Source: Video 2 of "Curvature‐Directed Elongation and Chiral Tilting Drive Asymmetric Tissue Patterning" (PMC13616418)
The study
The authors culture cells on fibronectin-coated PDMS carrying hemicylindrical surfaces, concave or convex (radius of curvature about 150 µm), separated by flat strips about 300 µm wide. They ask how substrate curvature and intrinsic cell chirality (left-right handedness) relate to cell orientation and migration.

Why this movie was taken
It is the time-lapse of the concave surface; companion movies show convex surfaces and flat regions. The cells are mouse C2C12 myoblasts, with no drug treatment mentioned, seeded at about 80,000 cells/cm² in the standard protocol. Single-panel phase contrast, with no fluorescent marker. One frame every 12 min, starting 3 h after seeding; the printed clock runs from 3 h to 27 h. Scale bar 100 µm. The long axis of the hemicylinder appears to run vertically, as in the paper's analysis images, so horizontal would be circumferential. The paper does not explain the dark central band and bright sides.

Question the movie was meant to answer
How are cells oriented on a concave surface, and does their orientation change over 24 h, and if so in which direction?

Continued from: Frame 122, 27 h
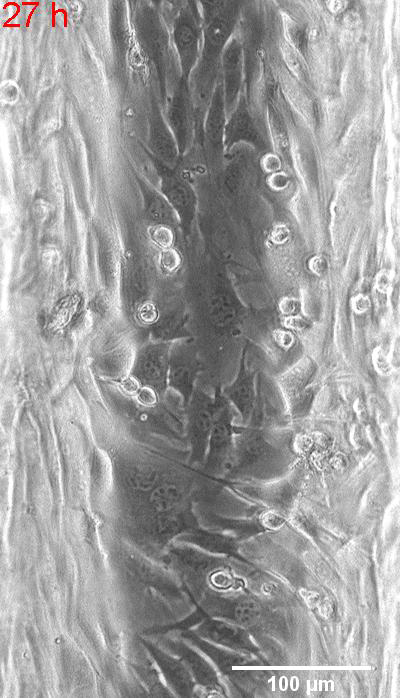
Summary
C2C12 myoblasts grip fibronectin through integrin adhesions, pull with actomyosin and repolarise against neighbours while dividing. At 3 h the midline cells had spread but lay mostly across or oblique to the groove, tilted both ways, with a small counterclockwise group near the head; cells nearer the walls more often followed the axis. By 9–11 h, upper and then lower patches of parallel spindles shared a counterclockwise tilt. A clockwise cluster assembled between them around 12–14 h, then dissolved, and at 15–19 h opposing and near-circumferential patches gave way to the counterclockwise direction, mostly without cells rounding, so crawling and repolarisation probably did most of the turning. The mid-groove joined partly by 20 h, then slipped back toward circumferential packing at 22–24 h during heavy division, before near-lengthwise cells broke into it at 26–27 h. By 27 h the upper groove was near-lengthwise with little lean, the lower groove obliquely counterclockwise and the middle mixed. Contact guidance probably spread local order, curvature or crowding may have steepened it, and either intrinsic chirality or the earliest local majority could have chosen the side.

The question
The movie answers partly. Orientation changes: along the midline, cell texture tilted counterclockwise (10–80° from the axis) rises from 43% at 3 h (clockwise 38%) to 78% at 19 h (clockwise 7%), then falls to 53% by 27 h as texture within 10° of the axis grows from 7% to 27%. The typical angle from the axis drops from 50–60° early on to about 25°. So the cells first gain a common side, then turn lengthwise, mainly in the upper groove. This is one groove, wall outlines are harder to read, and neighbour recruitment could amplify a chance start. The companion movies urge caution about chirality: the convex field ends 81% clockwise, the flat strip beside convex surfaces 81% counterclockwise, and the flat strip beside concave ones 74% clockwise. Each field becomes one-sided, even without curvature, but not to the same side. Curvature could reverse the lean, or each field could amplify its own start; only replicates can decide. In other work, C2C12 bias was weak on flat PDMS (PMC6190404), and airway smooth muscle in concave channels went circumferential (PMC8505749), so axial turning is not a general response to concavity.

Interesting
1. Tethered cells often divide along their retained tail, and some daughters respread on that line (16–19 h, 21–23 h). Residual adhesions may carry orientation through mitosis, whether the line is oblique, lengthwise or circumferential. I am moderately sure: one early tailed cell divided across its tail, tail-less cells also divided lengthwise, and some daughters later turned. Imaging spindle, membrane and paxillin, then cutting tails by laser, would test it.

2. The mid-groove stays near-circumferential between more ordered regions for most of the movie, despite presumably constant curvature, and breaks up only after about 25 h. It may be a boundary between alignment domains, held by crowding or frequent division. The persistence is clear; the cause is a guess. Mapping orientation and density across many grooves, with and without blocking proliferation, would show whether the band is random or division-dependent.

3. A slender cell leaves a taut strand within 12 min, and a rounded body appears about 90 µm away (27 h). Stored tension may have recoiled it after anchorage failed. I have low confidence, because identity is uncertain. Faster imaging of labelled cells, with strand ablation or myosin inhibition, would test this.

